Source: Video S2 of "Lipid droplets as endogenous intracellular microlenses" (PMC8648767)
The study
The authors work with lipid droplets naturally present in cultured human visceral adipose cells (fat cells). They test what these small, round, transparent droplets do to light passing through them, in imaging inside cells and in detecting fluorescence outside cells.

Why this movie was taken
It belongs to the test outside cells. A glass capillary (inner diameter 45 µm, wall 4 µm), standing in for a blood vessel, is attached to the surface of a living adipose cell containing a droplet about 20 µm across. Fluid containing blood cells and K562 human leukaemia cells flows rightward through it. Mitochondria of the K562 cells are labelled with Mito-Tracker (green). Single fluorescence view from the top, 60× objective, with droplet and capillary aligned. The yellow dashed circle marks the lipid droplet. The drawn grey tube probably represents the capillary; the orange dotted lines are not explained, perhaps the adipose cell outline. A label "Speed ×0.5" appears, presumably slowed playback. No clock or scale bar is visible in the frames seen.

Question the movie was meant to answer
Does the green signal from a cancer cell depend on its position relative to the droplet, and if so, how?

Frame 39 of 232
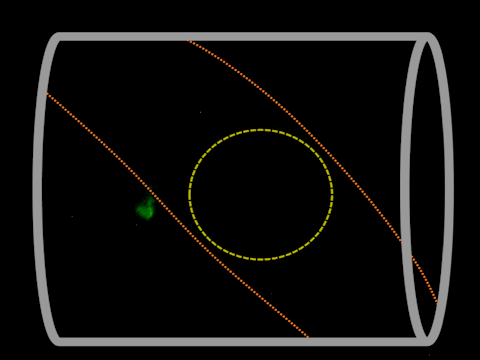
A K562 leukaemia cell sits in the fluid of a glass stand-in for a blood vessel, attached to a living fat cell whose lipid droplet may act as a tiny lens. Mito-Tracker marks the K562 mitochondria. Most dyes of this family accumulate there because respiring mitochondria keep a negative membrane potential, but the green-emitting version binds mitochondrial proteins and is used mainly as a measure of mitochondrial mass (PMC7289760); if that version was used here, brightness says little about respiration. The fat cell stores neutral lipid, mainly triglyceride, in a droplet bounded by a phospholipid monolayer. Such lipid refracts light more strongly than watery cytoplasm (PMC6027917), so a smooth, round droplet can concentrate excitation light and gather emitted light. The experiment asks whether a passing cell's signal changes when it lines up with the droplet, without any change in its mitochondria.

At this moment the labelled cell appears to be upstream, outside the droplet's marked edge and beside what may be the fat cell's border. Its mitochondria give a dim, uneven patch, a baseline away from the droplet. Scaled to the 20 µm droplet, the patch is only about 3 by 5 µm, far smaller than a typical K562 cell, so probably only a dense or in-focus mitochondrial cluster is detected; a cell fragment is possible. The droplet region is dark because nothing labelled is detectable there, and unlabelled blood cells would go unseen. One frame cannot show flow.

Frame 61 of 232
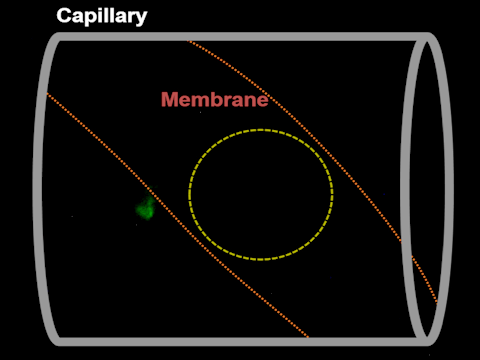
The leukaemia cell does not change at all: its Mito-Tracker patch keeps exactly the same place, outline and grain of brightness, which a live exposure of a suspended cell would not. This is a held image while labels are added, so it says nothing about whether the cell has stopped, stuck to the glass or kept steady mitochondria.

The new "Membrane" label supports reading the dotted lines as the fat cell's plasma membrane. The fat cell then crosses the capillary obliquely as a band, and its droplet spans most of the width between the two membranes, with only about 1 µm to spare on each side in this view, probably leaving little cytoplasm at its flanks. Stored lipid would therefore dominate the light path there. The K562 signal lies mostly outside this band, with only its faint tip at the membrane, so its dim mitochondria provide a baseline largely without the fat cell or its droplet in the way.

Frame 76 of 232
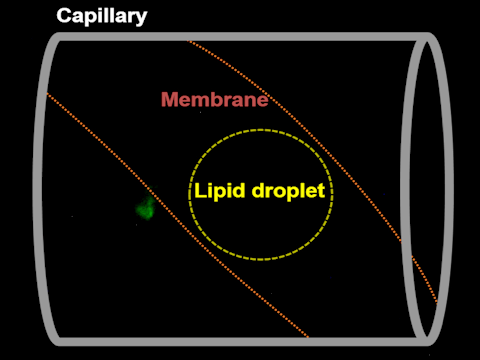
The leukaemia cell still shows no change: its Mito-Tracker patch is exactly the same, so the image is still being held while a label is added, and nothing can be said about flow or mitochondrial activity. The label confirms that the circled region is the fat cell's lipid droplet.

The layout does help predict what comes next. Taking the droplet as 20 µm, the drawn tube is about 46 µm wide inside, matching the real 45 µm, which supports the small size estimated for the labelled patch. The droplet therefore covers just under half the channel's width, and cells carried along the sides would miss it. This K562 cell's mitochondria lie about 5 µm upstream of the droplet, about 2 µm to one side of its centre line, so straight rightward flow should take them beneath or above it. If the droplet acts as a lens, their signal should rise there and fall afterwards; a lasting change would point elsewhere.

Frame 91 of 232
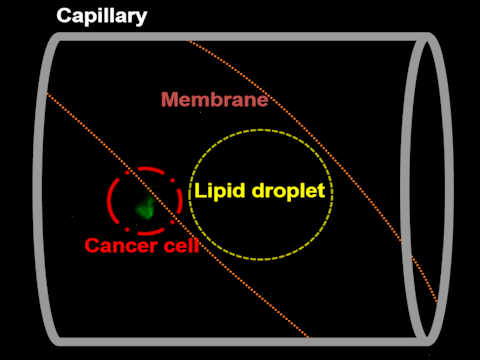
The leukaemia cell still does not change: its Mito-Tracker patch keeps the same outline and brightness while the image is held, so flow and mitochondrial activity remain unknown.

The authors now identify this signal as a cancer cell, which makes my cell-fragment alternative less likely. Their ring is about 10 µm across on the droplet's scale, about two-thirds of the K562 diameter measured elsewhere (average about 16 µm, with 80% of cells between 13 and 19 µm; PMC10456395), so it is probably a pointer rather than a traced edge. Either way, the detected mitochondria fill only a small part of the cell. K562 cells have a large nucleus that mitochondria surround, so the rest of the network is probably too dim or out of focus to register.

If the ring does lie inside the cell body, the cell's undetected front already reaches under or over the fat cell's edge, within about 1 µm of the droplet or closer. The mitochondria, still about 5 µm away, would reach the droplet later, and only they can report any lens effect.

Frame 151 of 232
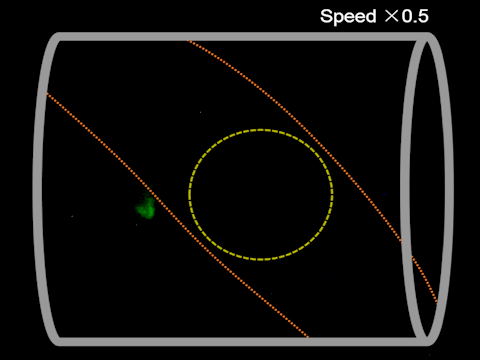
The leukaemia cell has made no measurable progress toward the droplet: its mitochondrial cluster still lies about 5 µm upstream, at the fat cell's membrane, with its centre shifted by less than 0.1 µm. The Mito-Tracker patch is subtly different, though, with a fuller lobe on the side facing the droplet and about 4% more total signal. This is a different exposure rather than the held image, probably the start of half-speed playback. A slight roll of the cell or a small focus shift could bring other mitochondria into view; the change is too small to suggest altered membrane potential, and it occurs outside the droplet, so it is not evidence of lensing.

Flow remains unproven: slow drift, brief adhesion or a clip only just started or restarted would all fit. The exposure need not even come after the held one, so the direction of this small change is uncertain. The patch is still the off-droplet baseline.

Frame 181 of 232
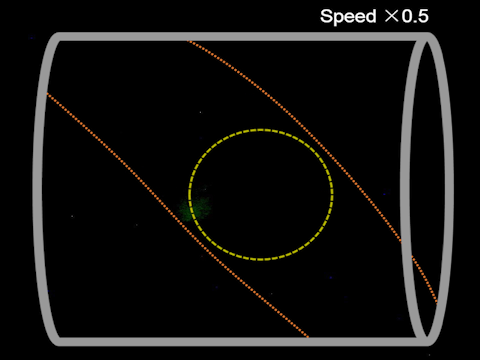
The leukaemia cell is now moving with the flow: its mitochondria cross the fat cell's membrane and reach the droplet's upstream rim, about 6.5 µm downstream of where they were. Playback first returns to the very image held earlier, so the clip restarted just before it. Across three successive exposures the mitochondria hardly move, about 0.2 µm; then they advance about 3 µm per exposure. That fits a cell released from brief contact with the glass or a restarted or pulsing flow; these frames cannot separate the two.

The Mito-Tracker signal has not risen as the cell arrives. Its total has fallen by more than half and its peak to about a third, its sharp lobes are gone, and the patch has lengthened to about 4 µm along the flow while narrowing to about 3 µm across it. The total had already dropped by more than a quarter while the cell was nearly still outside the fat cell, so the droplet cannot explain all of it. The cell probably rolled or changed depth. Motion blur would add to the lengthening, but would not by itself remove so much light. Loss of membrane potential is unlikely to act in so few exposures and would not change the patch's shape.

Only about half the detected light lies within the droplet's outline, near its rim, where a lens-like droplet would bend light sideways. The real test comes nearer its centre; the current path would pass about 2 µm off it.

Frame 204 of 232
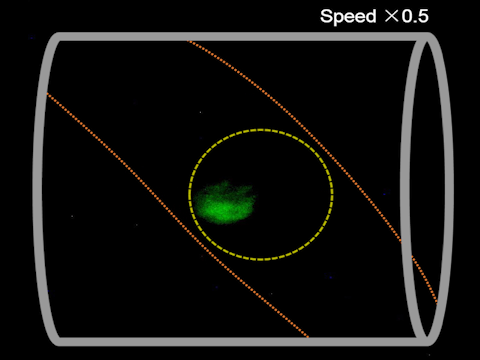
The leukaemia cell's mitochondria become detectable over a much larger area as the flow carries them under or over the fat cell's droplet. The total Mito-Tracker signal climbs about fifteen-fold from its low at the rim, to about six times the upstream baseline. Most of that gain over baseline is area: the patch grows about five-fold, to roughly 9 by 6.5 µm, while its brightest points are only slightly brighter than they were upstream.

The growth has a telling pattern. At first the leading edge advances about 2 µm per exposure while the trailing edge stays nearly pinned at the droplet's rim, with almost all the light inside its outline. The trailing edge then comes away from the rim, leaving the whole patch inside, its middle about 5 µm short of the droplet's centre. Mitochondria thus seem to light up as they cross the rim, as if the droplet were a window for their signal.

Simple magnification would spread the same light more thinly, so stronger excitation, better light collection or both probably lift more of the network above detection. That fits a lens-like droplet. Rolling or coming into focus could contribute, especially since the brightest mitochondria lie on the side farther from the droplet's centre. Fresh dye uptake or higher membrane potential is an unlikely cause of so rapid, position-linked a rise. Dimming on exit would strengthen the lens reading.

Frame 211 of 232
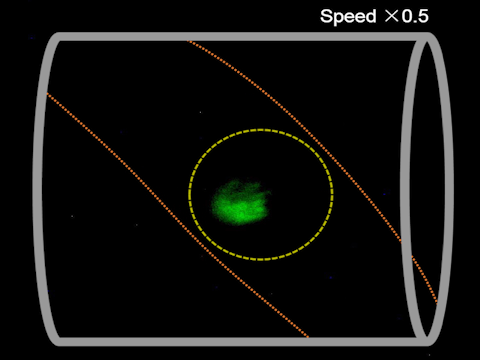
The flow carries the leukaemia cell farther under or over the droplet, and its mitochondria now send more light to the objective. The Mito-Tracker patch moves a little over 2 µm, leaving its middle roughly 3 µm short of the droplet's centre. Its bright part intensifies and fills in toward the leading side, for a total gain of about a fifth, much smaller than the earlier rise. That is consistent with the droplet's light-gathering effect approaching a plateau. The signal is still below the display's ceiling, so clipping in the movie does not explain the smaller gain.

The mitochondrial pattern is largely preserved: a dim, lobed half near the droplet's axis and a dense half farther away. This argues against much rolling during this interval, though a focus change remains possible. Because the lopsidedness travels with the cell, it probably reflects uneven mitochondria around the nucleus or their depth, rather than the droplet's shape.

The patch stays about 8 by 7 µm with nearly the same area, so the network stops growing now that all of it lies within the droplet's outline; what rises is its brightness. The exit still provides the key comparison.

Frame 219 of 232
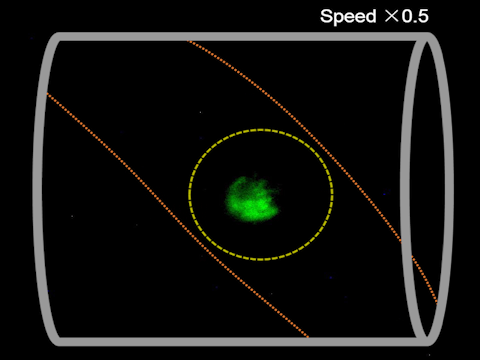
The leukaemia cell's labelled mitochondria are now almost aligned with the centre of the fat cell's droplet, and they send the strongest signal so far. As the middle of the Mito-Tracker patch moves from about 3 µm to 1.5 µm from that centre, its dense half brightens modestly. Another small gain after the steep rise near the rim fits a light-gathering effect that flattens toward the axis.

The patch does not enlarge; it shortens slightly along the flow, to roughly 8 by 7 µm, and shows crisper texture. Less motion blur, better focus or a slight turn of the cell could all sharpen it and add some brightness. A dim hollow within the fainter half is now partly rimmed by signal, perhaps where the nucleus excludes mitochondria.

The dense half stays on the same side, so gross rolling remains unlikely. At this pace the cell may not clear the droplet before the clip ends, leaving the exit comparison untested.

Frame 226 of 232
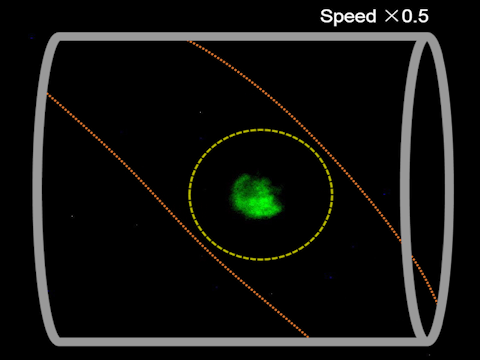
The leukaemia cell's mitochondria are now essentially centred on the fat cell's droplet, and their signal levels off. The middle of the Mito-Tracker patch advances only about 0.6 µm and drifts about 0.5 µm sideways, ending within about 1 µm of the droplet's centre, so my earlier estimate of a path passing 2 µm off-centre was wrong. The patch stays about 7.5 by 7 µm and its total signal rises only 2%, as expected if light gathering varies little near a lens's axis. Only about 1–2% of the patch is close to the display's ceiling, so clipping in the movie is not what flattens it, though the original camera's limit is unknown.

The cell has slowed over the last three intervals, probably through weakening flow or drag against the glass. Because it has hardly moved in the latest one, a levelling signal is also what an almost unchanged position would give. Slowness alone cannot explain the brightness, because the cell was also nearly still, yet dim, upstream.

The mitochondrial pattern is almost unchanged, with the dense region and the dim half in the same places, so the cell has not visibly turned. With six frames left, exit looks unlikely, so a focus change during entry remains hard to exclude.

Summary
A K562 leukaemia cell passes a living fat cell whose triglyceride-rich droplet, smooth, round and more refractive than cytoplasm, can act as a small lens. Mito-Tracker makes the leukaemia cell's mitochondria the light source. No clock is shown, so times are frame numbers.

From frame 39 to 150 one image is held while labels appear. The mitochondria form a dim patch about 3 by 5 µm, roughly 5 µm upstream of the droplet. Half-speed playback starts at 151 with the cell in the same place and a slightly different outline. By 181 it has reached the droplet's rim with less than half its earlier signal. Between 181 and 204 the detected area grows about five-fold, to about 9 by 6.5 µm, while the leading edge moves inward and the trailing edge stays near the rim until the whole patch is inside. Total signal reaches about six times the upstream baseline at 204 and about nine times at 226, after smaller gains through 211 and 219. It levels off within about 1 µm of the droplet's centre as the cell slows. So fast a rise probably reflects changed excitation or light collection rather than new dye uptake or mitochondrial activation. The last image is then held to the end, so no exit is shown.

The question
The movie answers the question partly. The cancer cell's signal does vary with its position: dim outside the droplet (39, 151), dimmest at the rim (181), much stronger inside (204), and strongest close to the centre (219, 226). Most of the gain over the upstream baseline is a larger detected area, about five-fold; mean brightness within the patch rises less than two-fold. Mitochondria become detectable as they cross the rim, and the patch stops growing once it is wholly inside. This fits a droplet that concentrates excitation, gathers emission, or both, though the movie cannot separate these.

The cause is not isolated. There is one cell, no exit, and no droplet-free control, so a change in depth or focus during entry could contribute. Display saturation is negligible until the last image and small there, but the movie's brightness may not be proportional to light and dim signal may be cut off, so the exact gain remains uncertain.

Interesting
First, the mitochondria dim before brightening (151–181). The droplet's edge may deflect light, or the cell may roll or change depth; more than a quarter of the signal was lost while the cell was still upstream and nearly motionless, so the edge cannot explain it all. The dimming is clear, its cause uncertain. Stepping a fixed bead across the rim at known depths would separate these.

Second, the mitochondria stay lopsided inside the droplet (204–226), with a dim hollow at 219. They may cluster beside a nucleus that excludes them. I am fairly confident of the asymmetry, but not of the nucleus, since the droplet could distort the image. A nuclear dye, with the same cells imaged away from the droplet, would test this.

Third, the cell pauses, advances about 3 µm per exposure, then slows near the droplet's centre. Uneven flow or drag on the glass is likeliest, but refraction could distort apparent speed, and an optical force is a remote possibility. The speed change is clear, its cause is not. Tracking unlabelled neighbours in transmitted light, varying laser power and adding droplet-free runs would help.

